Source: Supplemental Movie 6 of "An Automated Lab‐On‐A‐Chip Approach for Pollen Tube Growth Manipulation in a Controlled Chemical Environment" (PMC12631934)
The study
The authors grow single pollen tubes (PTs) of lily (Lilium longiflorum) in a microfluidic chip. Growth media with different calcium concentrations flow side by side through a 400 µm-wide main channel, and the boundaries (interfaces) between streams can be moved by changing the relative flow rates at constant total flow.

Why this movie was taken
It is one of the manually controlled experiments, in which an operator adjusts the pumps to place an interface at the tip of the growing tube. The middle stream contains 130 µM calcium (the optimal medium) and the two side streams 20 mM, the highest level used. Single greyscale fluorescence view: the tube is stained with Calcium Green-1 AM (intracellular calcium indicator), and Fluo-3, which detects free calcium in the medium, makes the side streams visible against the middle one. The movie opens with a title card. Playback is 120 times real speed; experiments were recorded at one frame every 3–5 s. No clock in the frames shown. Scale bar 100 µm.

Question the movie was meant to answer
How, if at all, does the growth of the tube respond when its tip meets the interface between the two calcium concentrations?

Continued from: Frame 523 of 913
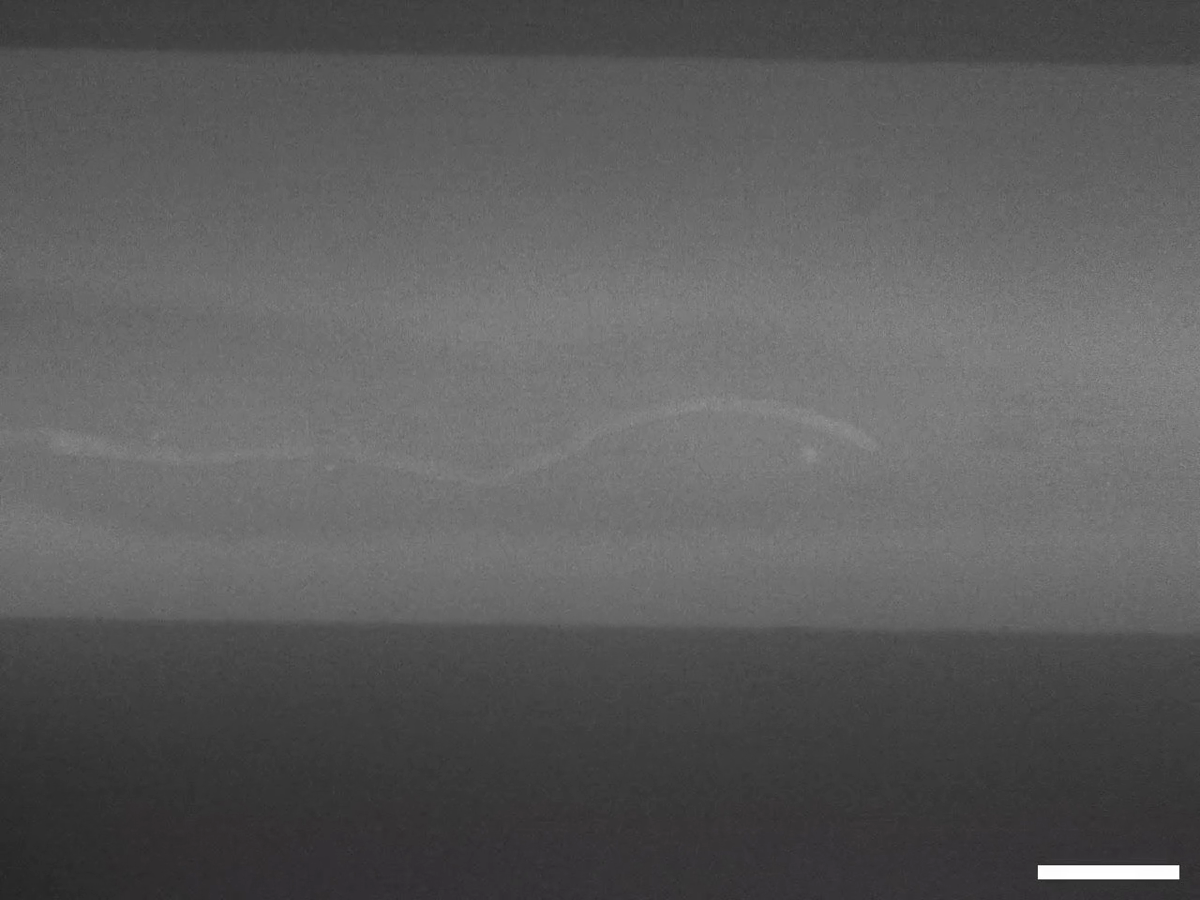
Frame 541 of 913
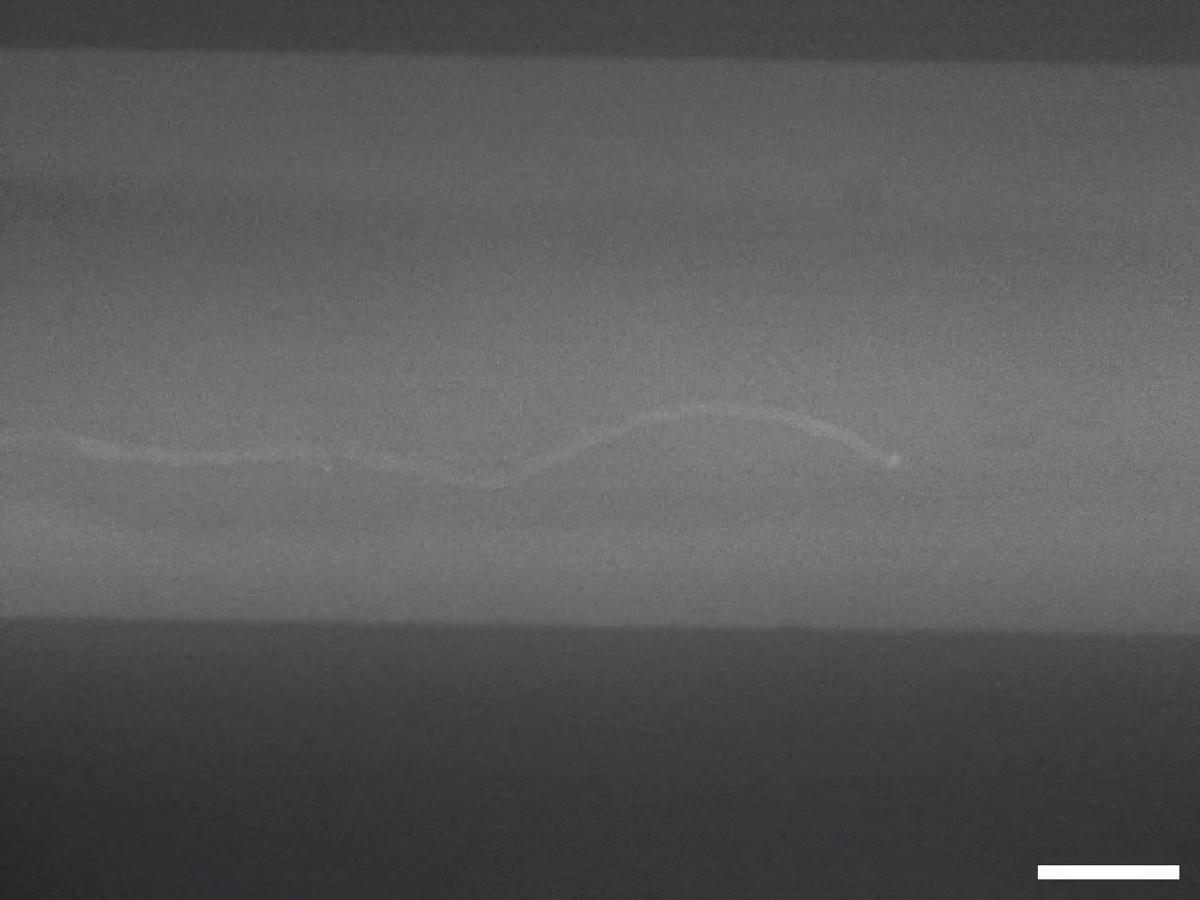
The tube is probably still growing, although a particle caught at its tip hides how much. Within the first 6–10 s a compact bright spot appeared just ahead of the apex, separated from the tube's end by a gap of several micrometres, at the moment the particle beside the tube vanished. It was therefore carried downstream by the changing flow and caught there. Over the rest of the interval, about 50–80 s, the spot stayed at a fixed distance from the arc's crest while the tube's end closed the gap, an advance of some 5–8 µm, in line with growth at its earlier pace, although a particle settling onto the tip cannot be excluded.

The spot is thus not a local apical calcium rise in Calcium Green-1, and no discharged cytoplasm suggests bursting. The particle could obstruct the tip, but there is no clear sign that it does.

The first high-calcium interface retreated, partly returned and retreated again; the opposite one withdrew some 20–30 µm and came back. The tube swung toward that opposite stream and mostly back, a passive displacement. Its heading stayed near 30°, with no new turn.

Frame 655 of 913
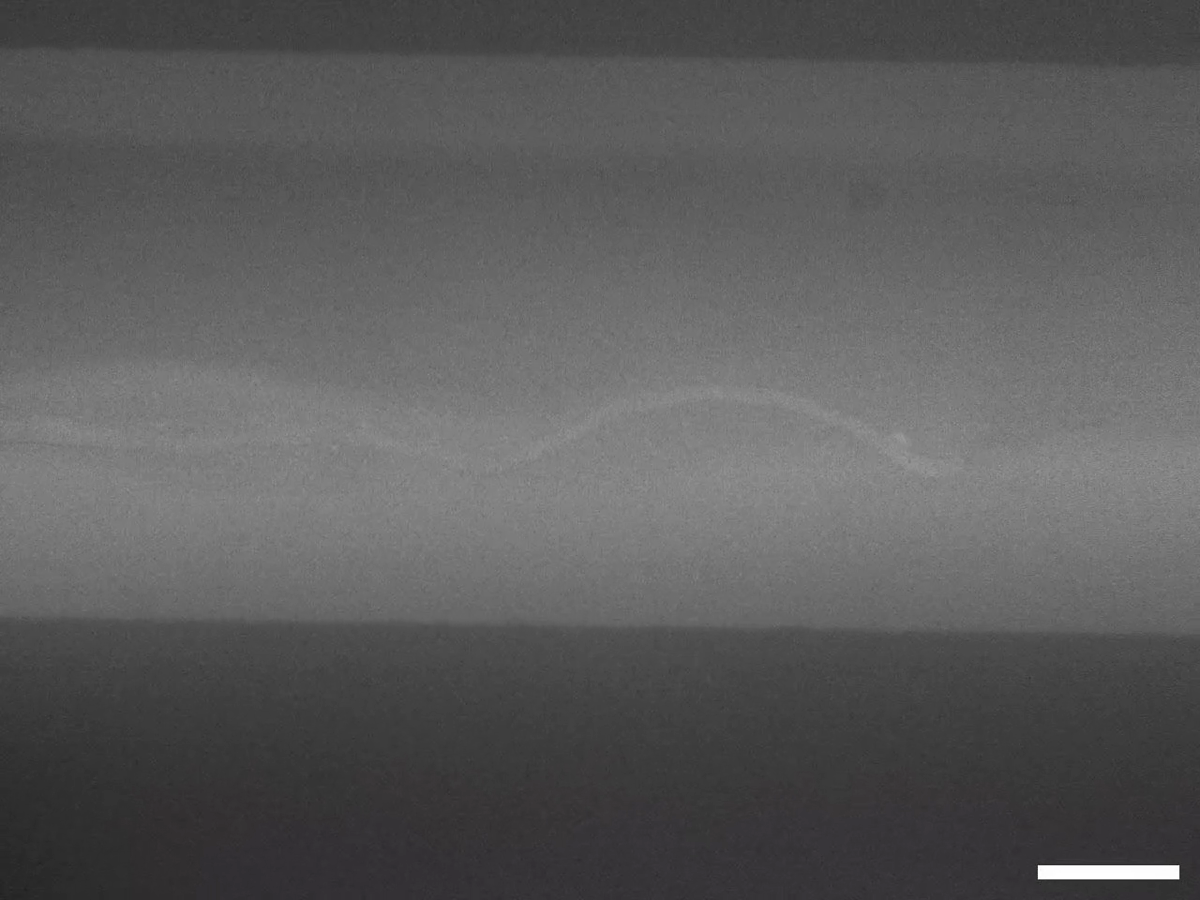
The tube has grown past the particle and turned again, this time away from the second 20 mM stream, which is the reversal expected if high calcium repels it. The operator brought that stream up to the tip and around part of the shank within the first 1–3 minutes. In that time the particle masks the apex, but the tip emerges beyond it within about 1.5–2.5 minutes, so extension had continued. Over the whole interval the apex added roughly 55–60 µm in about 6–9.5 minutes, some 6–10 µm/min, close to its earlier pace. High calcium at the tip therefore did not stop or clearly slow growth.

The new wall first steepened to about 35–40° toward that stream, then levelled to nearly axial over about 35–40 µm as it met the edge. This bend is tighter than the first arc and suggests that the growth site moved to the low-calcium flank, through one-sided wall stiffening or uneven influx. Opposite bends beside opposite streams make wandering less likely, although flow and contact with the particle could contribute.

The bright spot stayed at its old distance from the arc's crest while the apex passed it, so it is a particle attached to the tube's side.

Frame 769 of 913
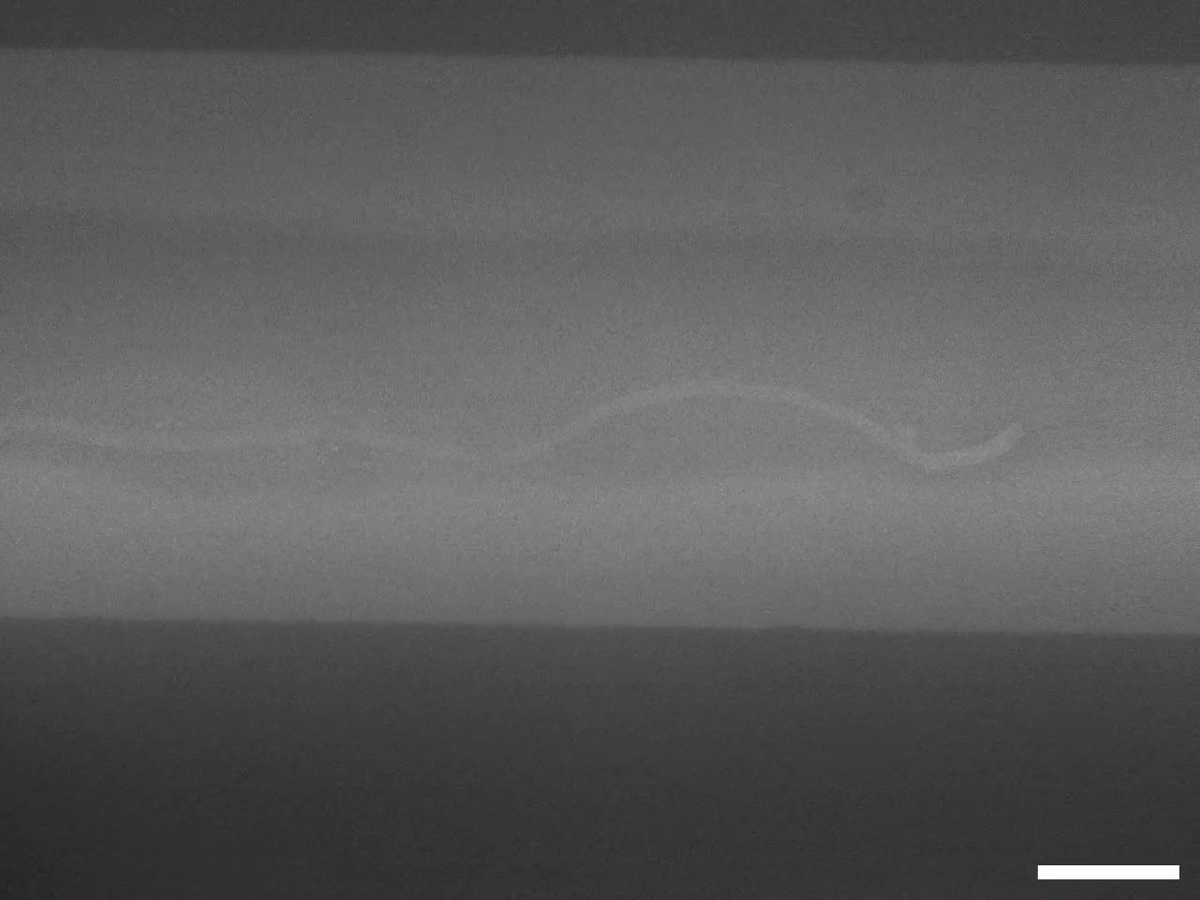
The tube has completed a second avoidance-like turn: it reached the 20 mM stream, levelled, and now heads about 35° away from it, a swing of some 70–75°. Its apex added roughly 50 µm in about 6–9.5 minutes while the older arc stayed put, so the hook is new wall, with secretion probably biased toward the low-calcium flank.

Growth was uneven. With its tip at the stream's edge, the tube first extended fast, almost 30 µm in about 2.5–4 minutes, and began tilting away. The operator then swept that stream up over the apex and the arc's crest four times, each for roughly 20–40 s with low-calcium gaps between. The tube grew through the first sweep but then added only about 3 µm in 1.5–2.5 minutes spanning the other three. Within about half a minute of the last withdrawal extension resumed and the hook deepened. Repeated immersion may thus have stalled extension, by stiffening pectin or disturbing secretion, but the tip also stood still between sweeps, so the effect would have to outlast each one.

Steady axial flow would align the tip with the channel, not carry it past, and the particle sits on the inside of the bend rather than blocking it, so both alternatives weaken. The first stream also widened but remains over 100 µm away. Calcium Green-1 contrast improved slightly at the apex as the Fluo-3 glow receded, with no one-sided signal resolvable.

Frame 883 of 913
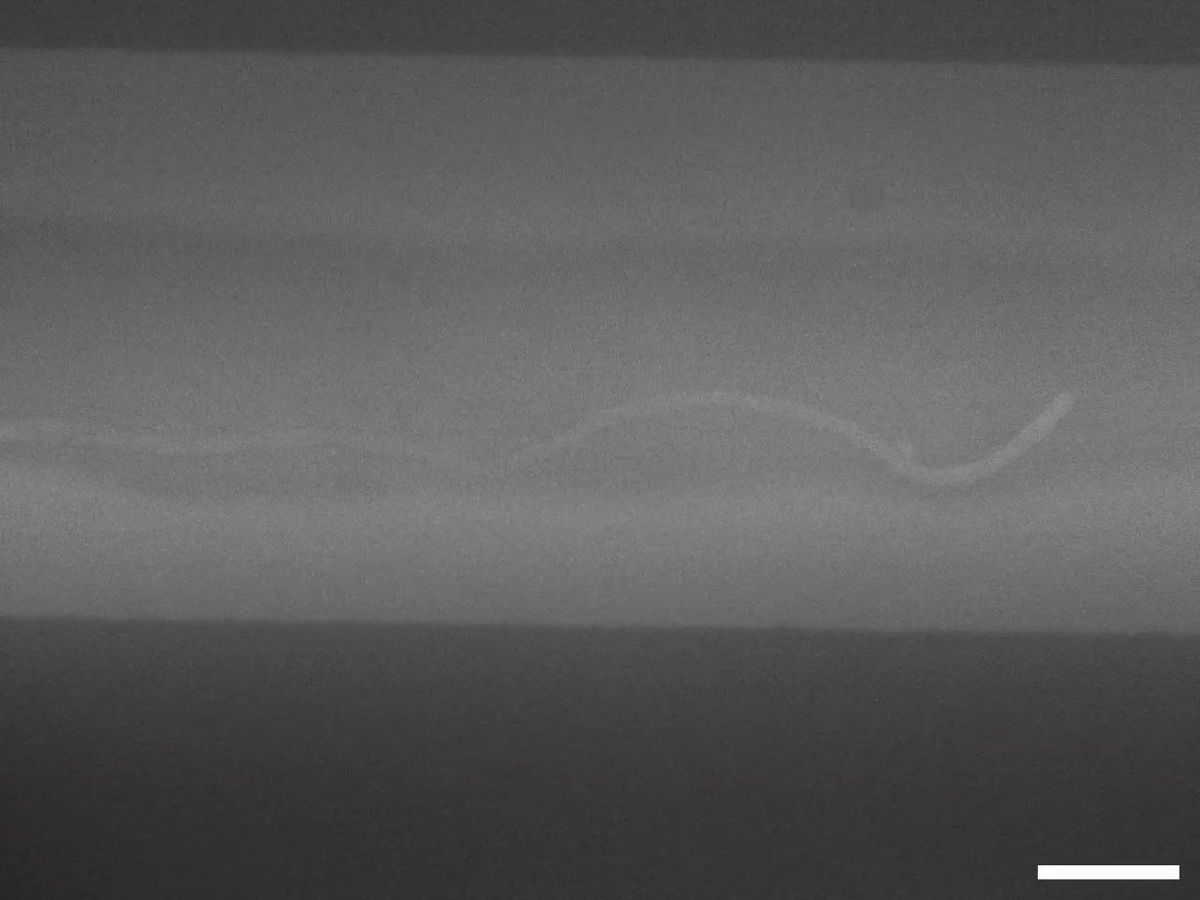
The tube is growing away from the second 20 mM stream in low-calcium medium, and its turn has largely settled into a straight course. From the hook to the apex it gained roughly 50 µm in about 6–9.5 minutes, some 5–9 µm/min, with no clear pause. The heading steepened only slightly, to about 40–45°, and the newest wall is nearly straight. The growth site has probably recentred on the apex as the tip moved some 60 µm from that stream, as expected if bending needs a sideways calcium difference.

The hook and attached particle slid together about 10 µm back toward the stream, so passive displacement hides part of the advance. Both interfaces barely moved, and the first stream, now ahead, remains roughly 100 µm away.

Two opposite turns near opposite streams, without lasting arrest, support avoidance of high calcium in this tube. Calcium Green-1 brightens in the newest 50 µm, its contrast rising by nearly half, while the medium beside it keeps the same glow. The background therefore does not explain it; higher cytosolic calcium, a thicker or better-focused tube, or more dye-laden cytoplasm could. The rise is not confined to the extreme tip or to one flank, so one-sided influx and wall stiffening remain unseparated.

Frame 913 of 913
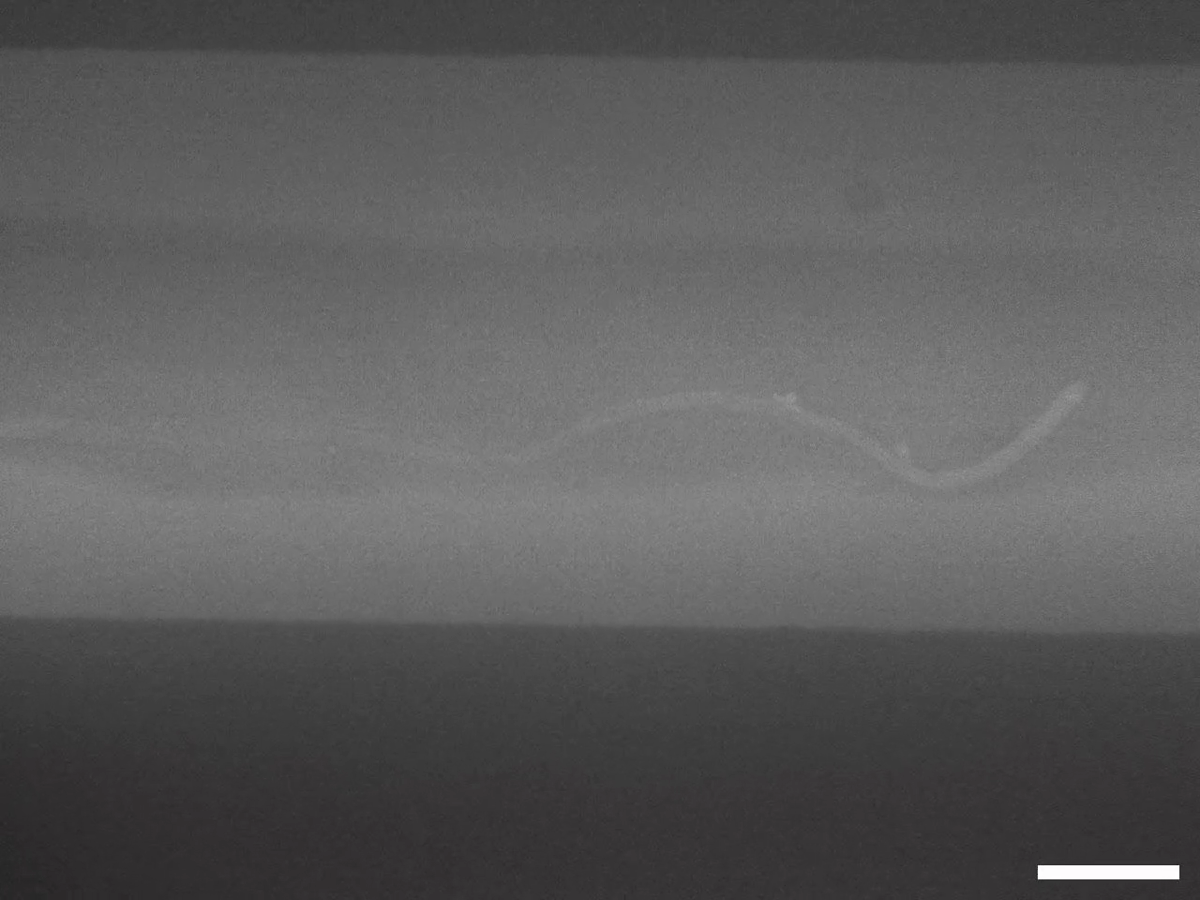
The tube ends the movie still growing in the 130 µM stream, on a straight course of about 40–45° away from the second 20 mM stream. Its apex gained roughly 12–13 µm relative to the hook in 1.5–2.5 minutes, or some 5–8 µm/min, without a clear pause. The straight new wall supports a recentred growth site once the sideways calcium difference is weak. A second particle was caught near the arc's crest, and the older shank shifted slightly, probably passively; neither is growth.

The tube tolerated repeated 20 mM contact and twice turned away from it, first gently, then sharply, which is best explained by avoidance. Its one long standstill came during the repeated sweeps of high calcium, but its slowest growth otherwise was at the start and partly in low calcium, so rate alone says little. This is one tube without a uniform-calcium control, and the first stream, now about 95 µm from the tip, was not met again. Calcium Green-1 remains brightest in the newest stretch but shows no resolvable one-sided signal, so the mechanism stays open.

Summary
A lily pollen tube is one cell that builds wall only at its apex, so its shape records past headings. Known work ties steering to the apical calcium gradient, actin and vesicle secretion; outside the cell, calcium also stiffens pectin (PMC5293803). Times run from the first tube view (frame 61), at 3–5 s per frame.

An old bend already pointed the tip at one 20 mM stream, at about 33°. Growth was slow at first, about 2–3 µm/min, with or without contact. During a longer contact (to 5–9 min) it about doubled, and the wall laid down then ran at about 20°, a slight turn away that stayed in the wall. In low calcium it grew on, curving a little further (to 11–18 min). During sustained proximity to the same stream (to 17–28 min) this became a gentle arc away, which deepened until about 23–38 min. A particle then caught on the tip and hid it, but growth continued past it. The tip met the opposite stream and by 30–50 min had levelled there. Four brief sweeps of that stream over the apex followed, and growth nearly stopped for 1.5–2.5 min, then resumed; by 35–59 min the tube had hooked away. It then grew nearly straight to the end (43–71 min). From frame 115 the tube added roughly 365 µm, averaging about 5–9 µm/min.

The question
The movie answers this partly. The tube kept growing after meeting 20 mM calcium and turned away from it on both sides. The first turn (frames 115–511) was gradual: it began slightly during the second contact, drifted on in low calcium and deepened with the third approach, so its cause is less certain. The second (frames 541–769) is the strongest evidence: the tip levelled at the opposite stream's edge, then swung away by about 70–75° in all, in new wall. Frames 883–913 show straight growth once clear of that edge. Opposite turns from opposite streams favour avoidance over wandering, and a tube in the study's 10 mM movie also bends away from one stream's edge and then levels at the other. One tube, without uniform-calcium or calcium-free dye and osmotic interface controls, cannot prove calcium alone was responsible, and Calcium Green-1 does not resolve the mechanism.

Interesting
First, the early turn was gentle and continued as the tip left the edge, whereas the later one was sharp. The apex may retain its polarity bias, or sensitivity may rise with exposure; steepness of the gradient and contact angle also differed. Confidence is low to moderate. Repeating identical pulses on either flank in varied order, while imaging ROP GTPase or vesicle markers, would test this.

Second, steady contact at the edge did not slow growth, yet extension stalled while the stream was swept repeatedly over the tip. Sudden calcium, flow or osmotic steps may disturb secretion or turgor more than a constant gradient does. I am fairly sure of the stall, unsure of the cause, since it happened once. Identical sweeps of 130 µM medium, imaged faster, would separate these.

Third, Calcium Green-1 contrast in the old shank fell to about a third, beginning before the medium around it brightened, while the newest 50 µm became brighter late on in steady medium. Cytoplasm and dye may have moved forward, leaving vacuole behind, or apical calcium may have risen; bleaching and focus could contribute. Confidence is low to moderate. A calcium-insensitive cytosolic dye and callose staining would test it.

